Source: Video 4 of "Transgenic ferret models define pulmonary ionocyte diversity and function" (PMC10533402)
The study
The authors make transgenic ferrets to study pulmonary ionocytes, rare airway epithelial cells rich in the anion channel CFTR, and test what these cells do in the airway, including whether they move anions themselves.

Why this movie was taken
It is one of a set of live recordings of single ionocytes given different apical buffers. The cell is a wild-type ionocyte in a ferret tracheal epithelial culture grown at an air-liquid interface. FOXI1-CreERT2, activated by 4-hydroxytamoxifen, switches on a halide-sensitive YFP (H148Q/I152L, shown yellow), which is dimmed by iodide relative to chloride. The basal side sits in chloride buffer; after a baseline, a small volume (18 µl) of chloride buffer with forskolin and IBMX, which stimulate CFTR, is added apically. A printed label names this challenge; whether it appears exactly at the moment of addition is not stated. Single panel, confocal, recorded continuously; frame interval not given. Scale bar 33 µm.

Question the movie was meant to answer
Does the YFP signal of the ionocyte change after apical chloride buffer is added, and if so, how?

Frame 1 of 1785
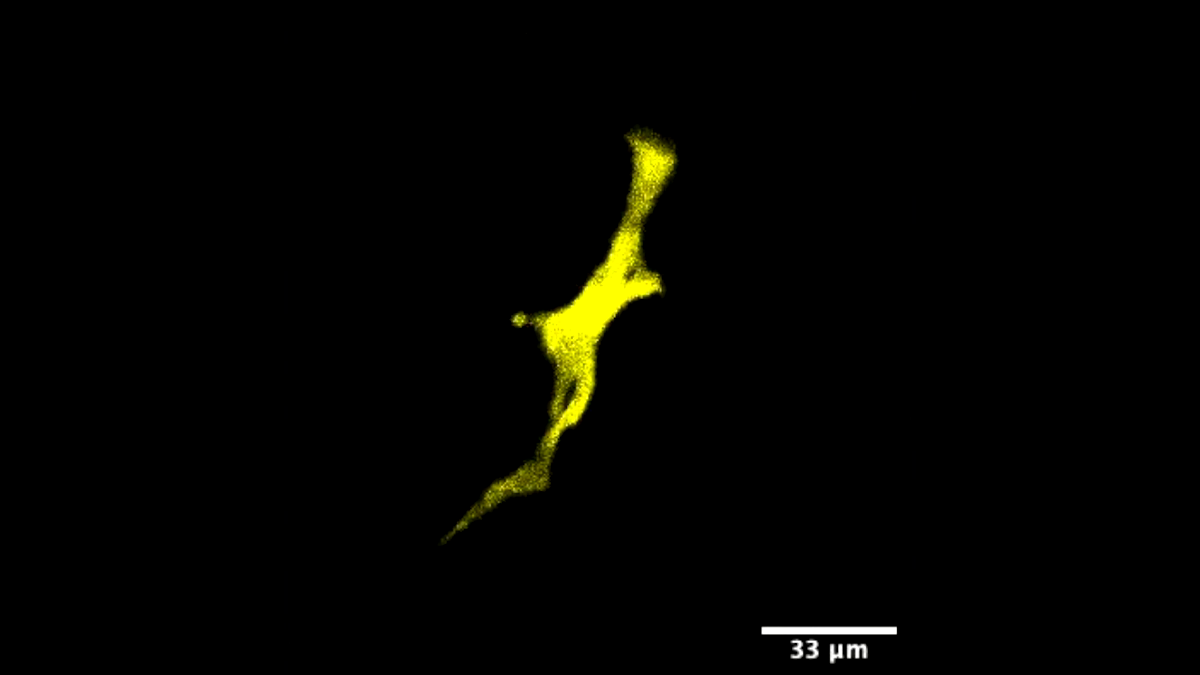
A single ionocyte is at rest before its challenge, with no challenge label yet on screen. Its neighbours are surely present in the epithelial sheet, but they have not switched on the FOXI1-driven reporter and so stay dark. The YFP fills a cell body and several branching processes that together span roughly 110 µm, one forking and rejoining around a gap, probably where it skirts an unlabelled neighbour. In other work, ionocytes send such basolateral extensions among surrounding cells; this view does not identify the apical pole.

Ionocytes carry abundant CFTR, normally in the apical membrane. Forskolin raises cAMP and IBMX slows its breakdown, so protein kinase A phosphorylates CFTR and the channel can open, letting anions move down their electrochemical gradient. The YFP reports the resulting cytosolic halide: iodide quenches it strongly, chloride only weakly.

With chloride on both sides, the coming addition tests what stimulation and added fluid do without iodide. Large quenching would not be expected, though chloride redistribution or a volume change could shift the signal modestly.

The bright reporter fits a cytosol free of iodide, but one frame cannot give its chloride level. The cell body looks saturated, so the dimmer processes should show small changes better.

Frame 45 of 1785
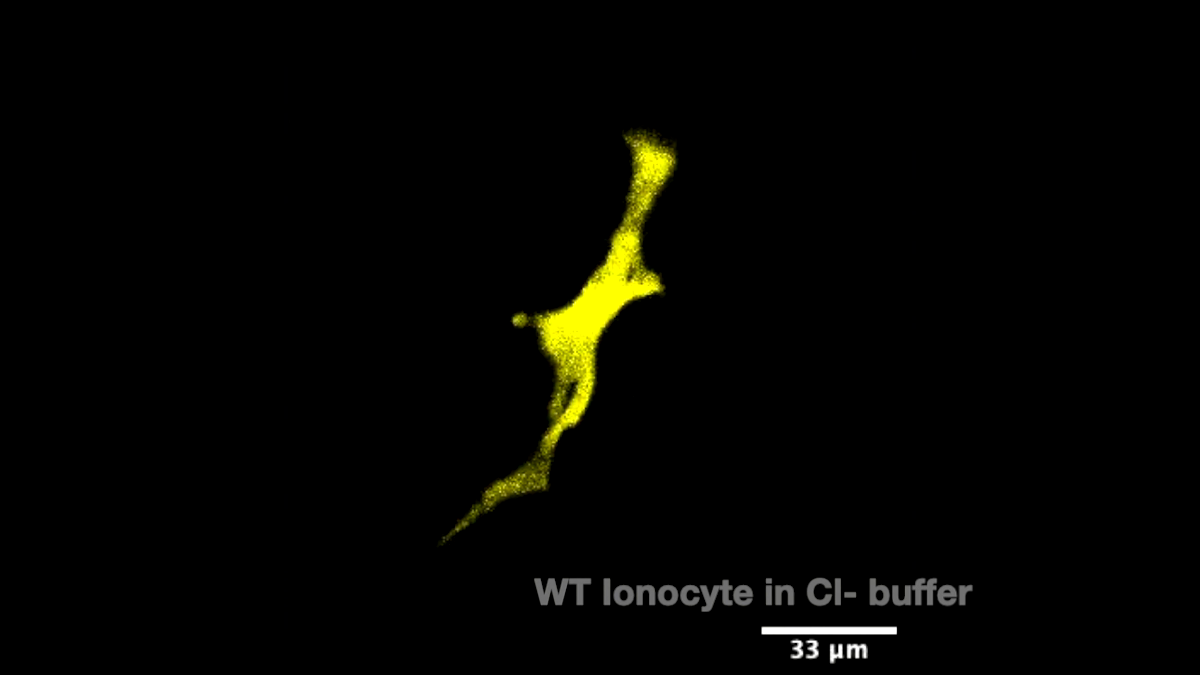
The ionocyte holds steady: its cell body stays bright, and the dimmer processes, where a modest change would be easiest to see, vary only within the grain of the recording. The forked process keeps its gap and the long, thin process keeps its length, so there is no sign of retraction or gross swelling.

This stability fits a cytosol whose halide content is not shifting enough for the YFP to report, with chloride entry and exit probably near balance. It does not show that CFTR is closed, because an open channel carries little net chloride when the ion is close to its electrochemical equilibrium, and this YFP responds only weakly to chloride.

A label naming the wild-type ionocyte and chloride buffer fades in over this interval, but it may simply name the condition. With no accompanying change in the cell, these frames cannot show whether forskolin and IBMX have arrived, so this stretch is best treated as baseline.

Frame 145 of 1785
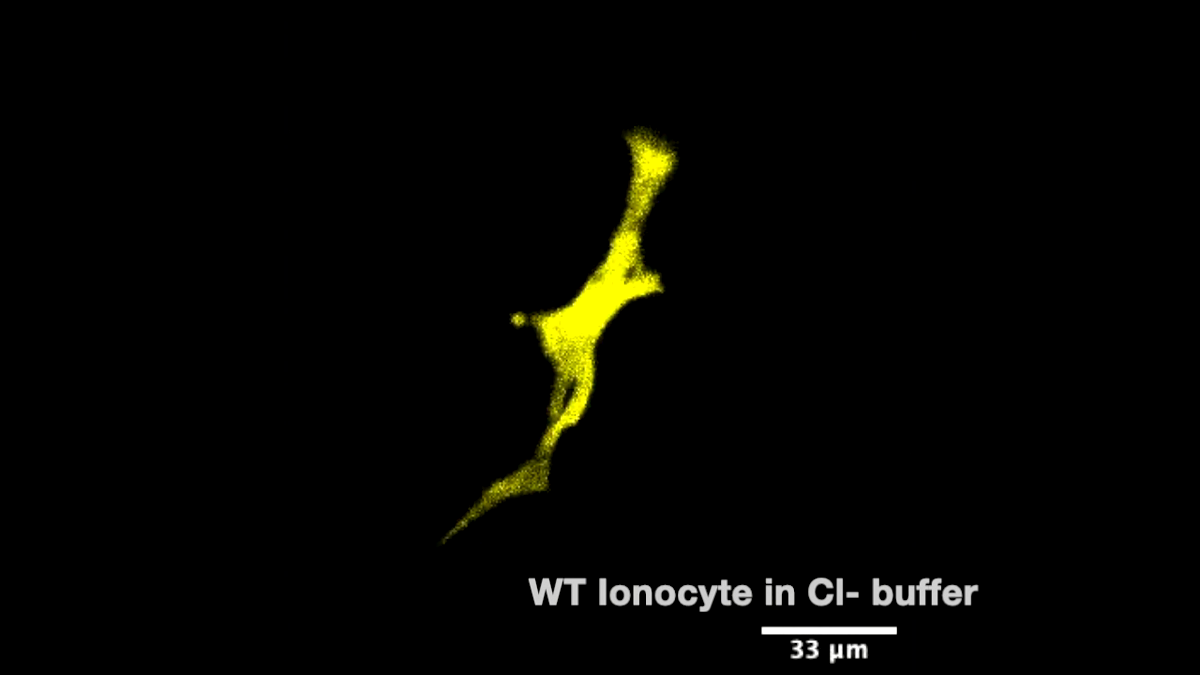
The ionocyte remains at its steady state, with no sustained change in the YFP or in cell shape. The unsaturated parts are the most informative. The far process, the fork around its gap and the neck toward the opposite end show only slight brightness differences, no larger than the flicker between neighbouring frames. Cytosolic halide is therefore not shifting enough for this reporter to show it, although a small change could be hidden in the saturated cell body.

The steady signal under continuous imaging also argues against rapid photobleaching, so a later abrupt drop would be hard to blame on bleaching alone. The fork and thin process keep their outlines, giving no hint of gross swelling or shrinkage.

The label is still only fading in, and nothing in the cell marks the arrival of buffer, so I would extend the provisional baseline through here rather than call this a response, or a lack of one, to CFTR stimulation.

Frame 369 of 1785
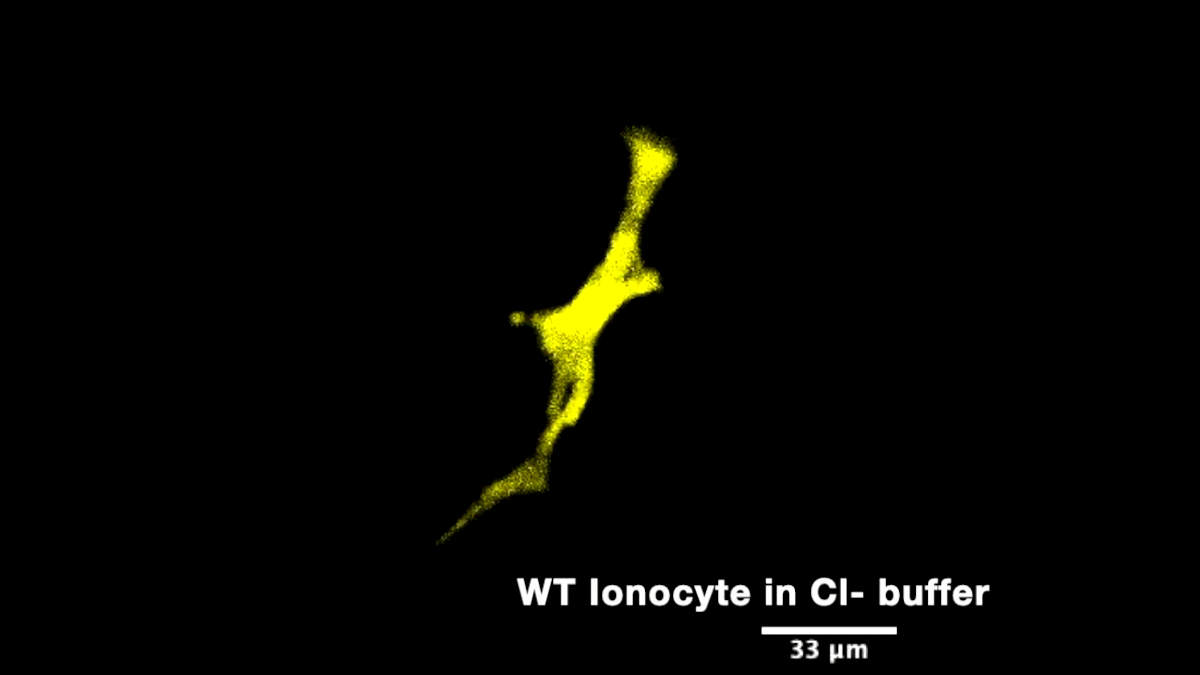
The ionocyte shows no cell-wide change in cytosolic halide. Its summed YFP stays within about 1% and the fork and far process hold. The thin connection and the side process lose about 5% while the broad end gains a similar amount, an opposing change that suits a slow lateral or focal drift rather than chloride moving into one shared cytosol. The cell keeps its branches and the gap in the fork, and the thin far tip has neither retracted nor clearly grown, so a gross volume change is unlikely.

The label reached full strength during this interval without any step in the signal. It names the cell and its bath, as the same title does before addition in the matched iodide recording, so this is best read as baseline. At rest, chloride is probably set by several routes: other work finds apical CFTR with basolateral barttin chloride channels in ionocytes, and the cotransporter NKCC1 on the same membrane but with little effect on liquid absorption (PMC10575720). A small chloride shift could still escape this weakly chloride-sensitive reporter.

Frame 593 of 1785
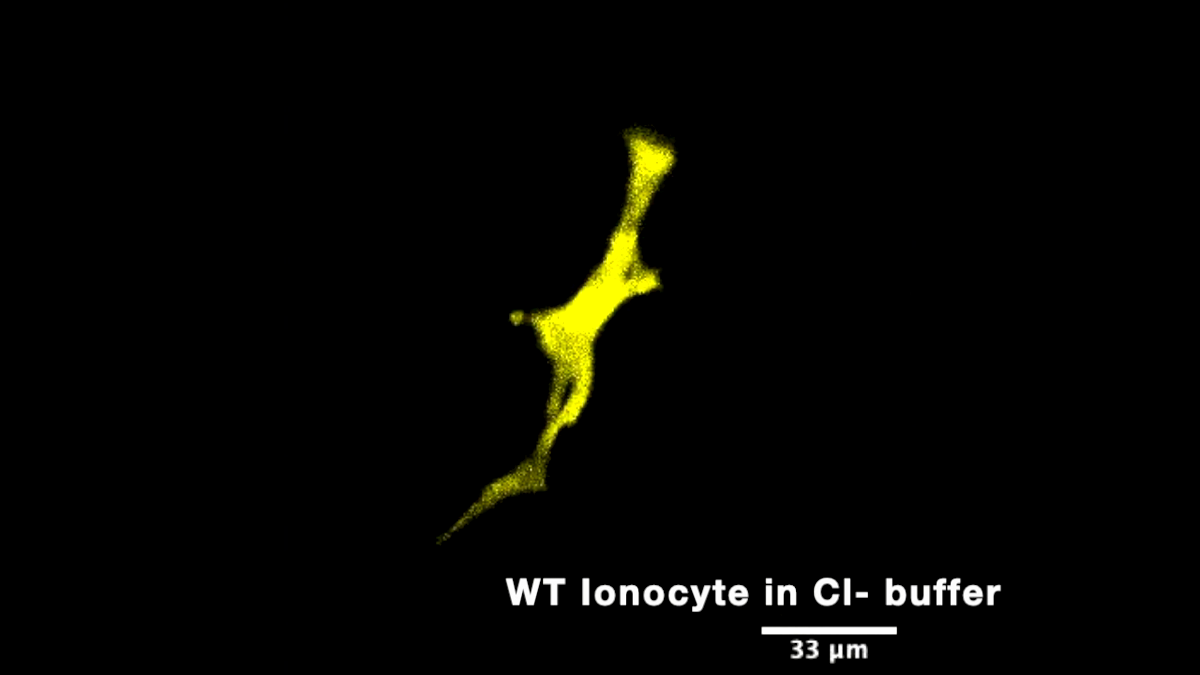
The ionocyte continues to hold its cytosolic halide close to the starting level, with no abrupt or sustained quenching of the YFP. The unsaturated fork, the thin connection beyond it and the neck toward the opposite end finish 2 to 4% dimmer, and the side process about 6%, while the broad end does not dim at all. Slow bleaching, slight focal drift or a small chloride gain are all candidates, but the unaffected broad end favours drift.

The cell also keeps its fork gap, side processes and far tip, so there is no gross volume change. The label displayed throughout names the bathing chloride buffer, not a challenge, so its presence is no evidence that forskolin and IBMX have arrived. This stretch is probably still resting baseline, in which chloride entry and exit would be expected to stay nearly matched.

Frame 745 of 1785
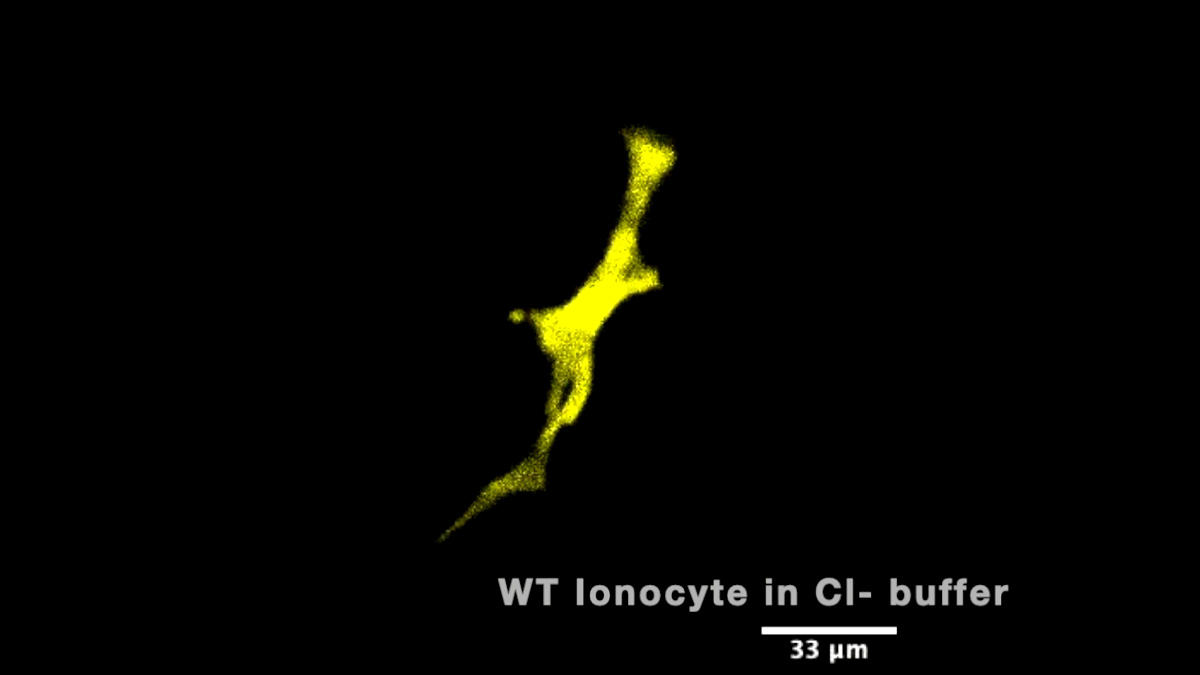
The ionocyte still holds its cytosolic halide near the starting level, with no step or rapid quenching of the YFP. The slight dimming noted before continues: the thin connection, the neck and the side process lose about 5 to 7%, the fork and far process only 2 to 3%, and the thin bridge to the small side knob becomes, if anything, a little clearer. The summed signal falls only about 2%. A loss this gradual and uneven fits slow bleaching or a small focal drift at least as well as chloride gain. The fork gap and long tip keep their form, so the cell has not visibly swollen, shrunk or withdrawn its processes.

The label is now fading out, as a title would. Forskolin and IBMX have probably not yet arrived, and this stretch says nothing firm about CFTR activity. As baseline, it sets a slight downward drift of about 2% per 100 frames against which any later response should be judged.

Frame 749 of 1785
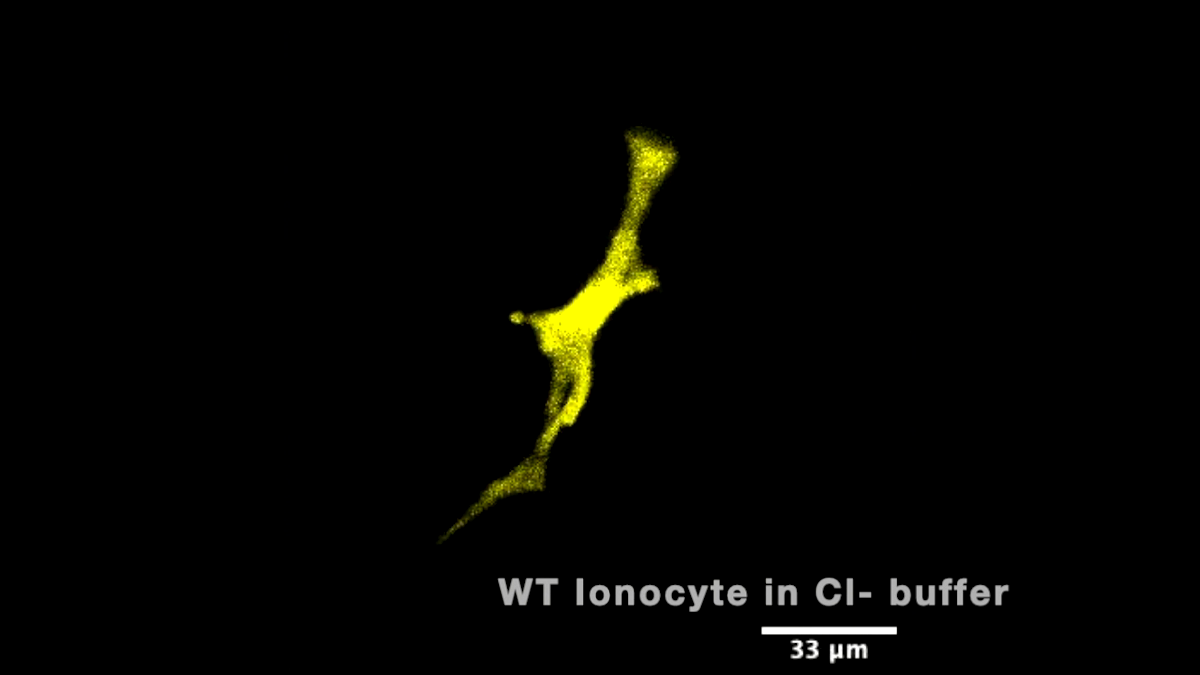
The ionocyte's YFP steps down abruptly here, losing about a tenth of its summed signal within three frames, far faster than the baseline drift. The neck and broad end lose about a fifth, the side process and the far process and its tip 10 to 15%, and the fork about 6%, while the saturated core could hide much of any matching loss.

The change is not uniform, as a purely cytosolic halide rise should be. The flank of the cell body and the small side knob keep their brightness, the bridge between knob and body becomes clearer, and the fork's gap stays as open as before, with little sideways shift. Fluid landing on the apical surface, moving the epithelium relative to the focal plane or changing its optics, therefore probably explains much of it. The matched recordings of a wild-type and a CFTR-knockout ionocyte given iodide also drop abruptly, by about 13 and 9%, before their challenge labels. A step shared with a cell lacking CFTR is unlikely to be CFTR-dependent halide entry, and makes this the likely moment of the forskolin and IBMX addition.

What matters is whether the dimming persists once the cell's outline settles.

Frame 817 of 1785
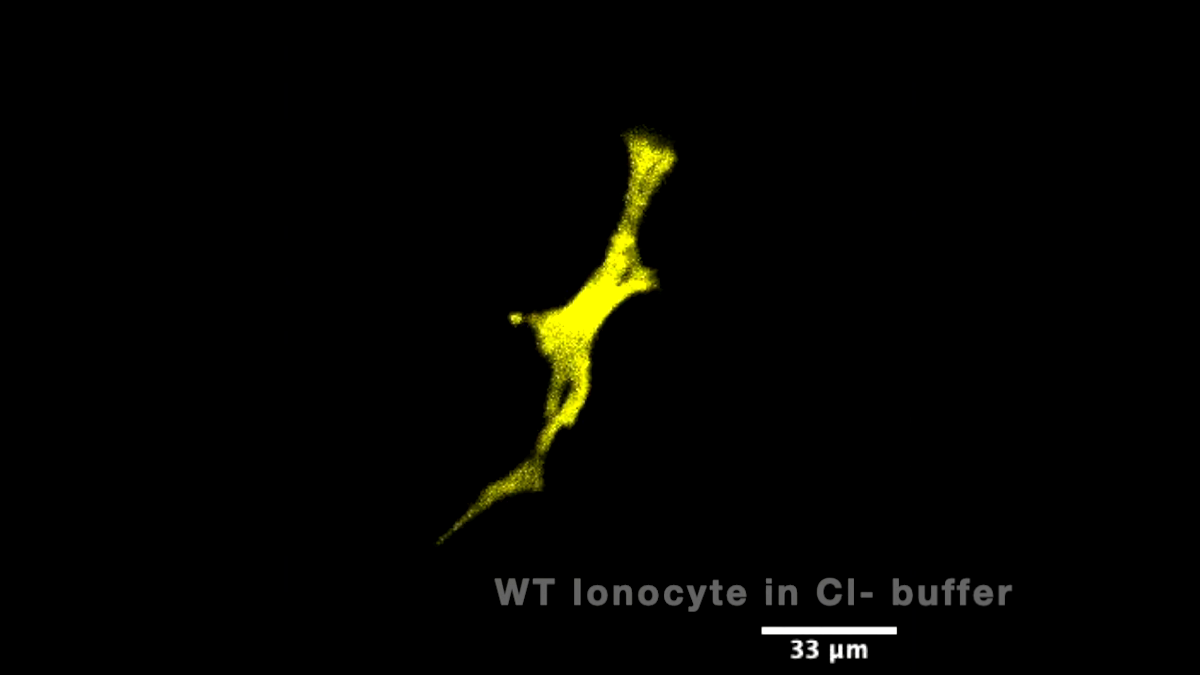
The ionocyte's YFP begins to recover after the abrupt step, regaining nearly half of the summed signal it lost. The far process and its tip, the thin connection and the fork come back close to their earlier brightness, and the neck and broad end recover partly, while the side process stays dim. Continuing halide entry should dim these regions further, so sustained quenching did not follow the step.

A partial rebound of this kind fits the epithelium settling back toward its former depth after fluid landed on it. Net chloride loss through stimulated CFTR could also brighten the reporter, but would not leave the side process behind. In the matched recording of a CFTR-knockout ionocyte, a similar step also rebounds, so CFTR is not needed for it.

The outline does not return to what it was. A dark notch deepens where the side process joins the neck, and darker patches appear in the broad end, while the fork's gap and the long tip stay as they were. A slightly different optical section or a real change in those cytoplasmic regions could each do this, and a single plane cannot separate them.

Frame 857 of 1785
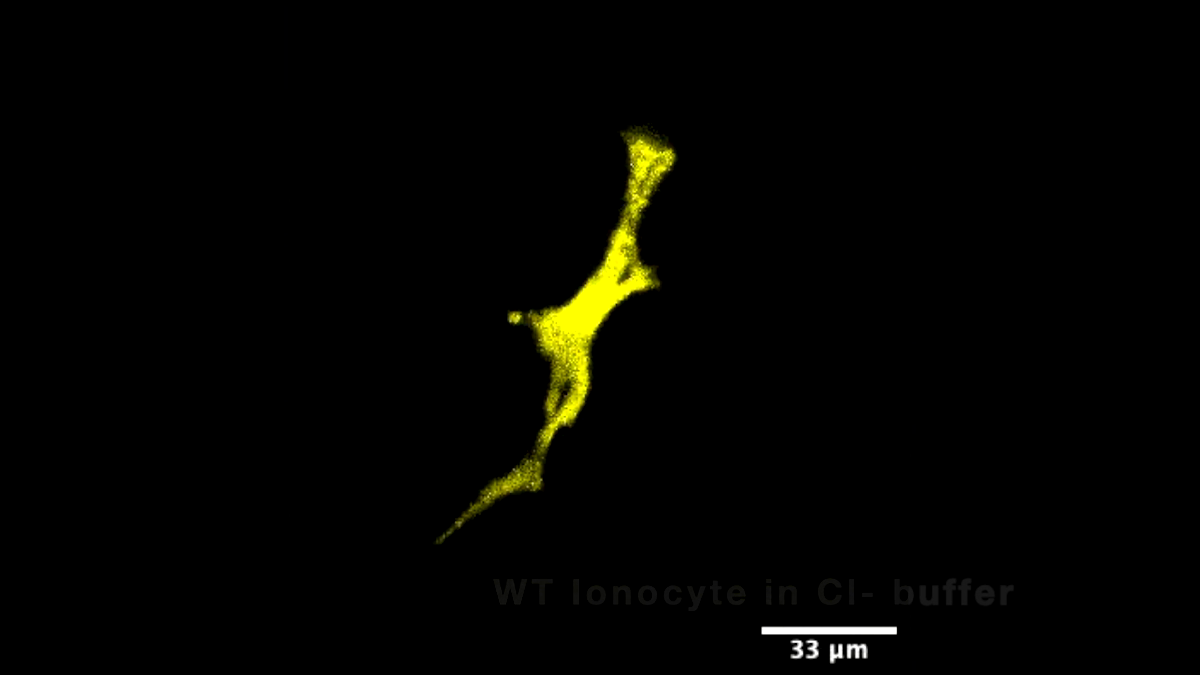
The ionocyte goes on recovering its YFP after the step, more slowly, with no sign of quenching. The far process is now back to its starting brightness, and the neck and broad end gain about another 5%, while the thin connection and fork stay level within the grain. Rapid chloride loading is therefore unlikely, although a small gain or a balanced flux through CFTR would go unseen with this reporter.

The recovery is not shared by the whole cell. The flank of the cell body slips by about 3% as the neck brightens, and the side process stays at its reduced level, with the notch beside it deepening into a slit. A cytosol-wide halide change should move connected regions together, so the epithelium is probably still settling relative to the optical section. The fork's gap keeps its depth.

The long tip and side knob persist, so the cell shows no gross volume change or retraction.

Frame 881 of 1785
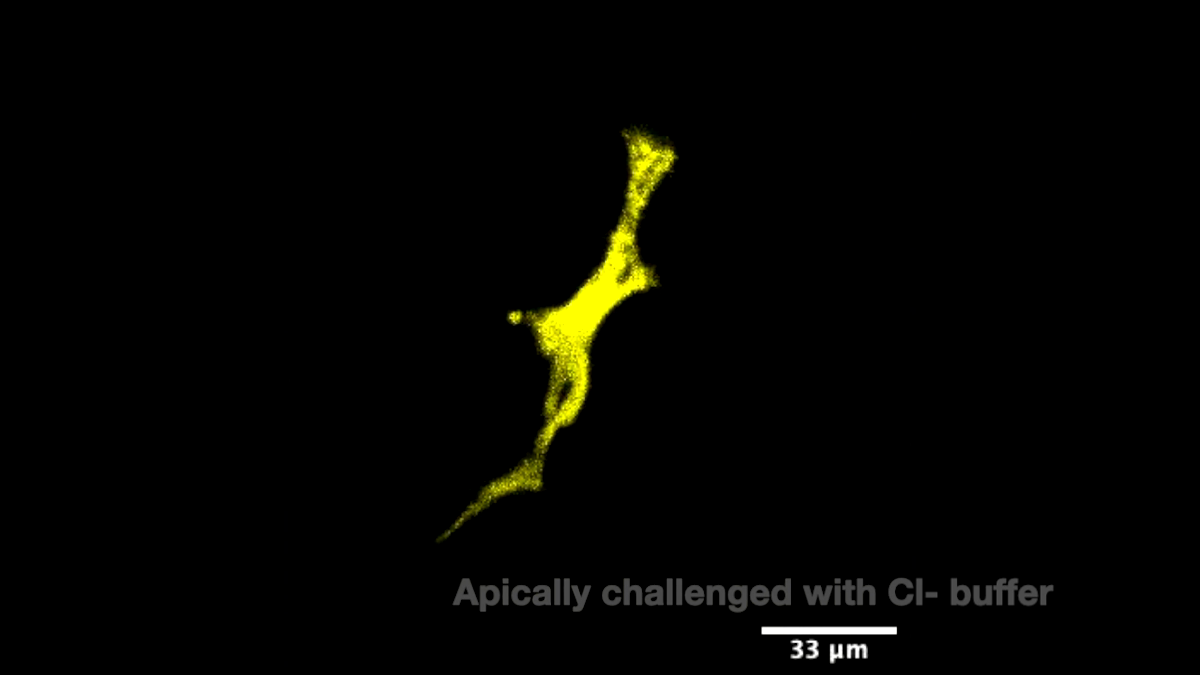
The ionocyte shows no resolvable change in cytosolic halide as the announced chloride challenge label replaces the baseline title and begins to brighten. The far process, the thin connection and the fork keep their YFP signal within the grain, and the recovery from the step has levelled off. The neck and broad end look slightly patchier without matching dimming of the far process, so a small focal drift is a likelier cause than quenching. The branches and long tip persist, so the cell shows no gross volume change.

The earlier abrupt step came over 100 frames before this label, but the label probably lags the addition. In the matched wild-type recording with iodide, the step and strong quenching both begin before the challenge label appears. If the step marks addition here too, forskolin and IBMX have already had some time to raise cAMP and activate protein kinase A, and the cell has so far regained signal rather than lost it.

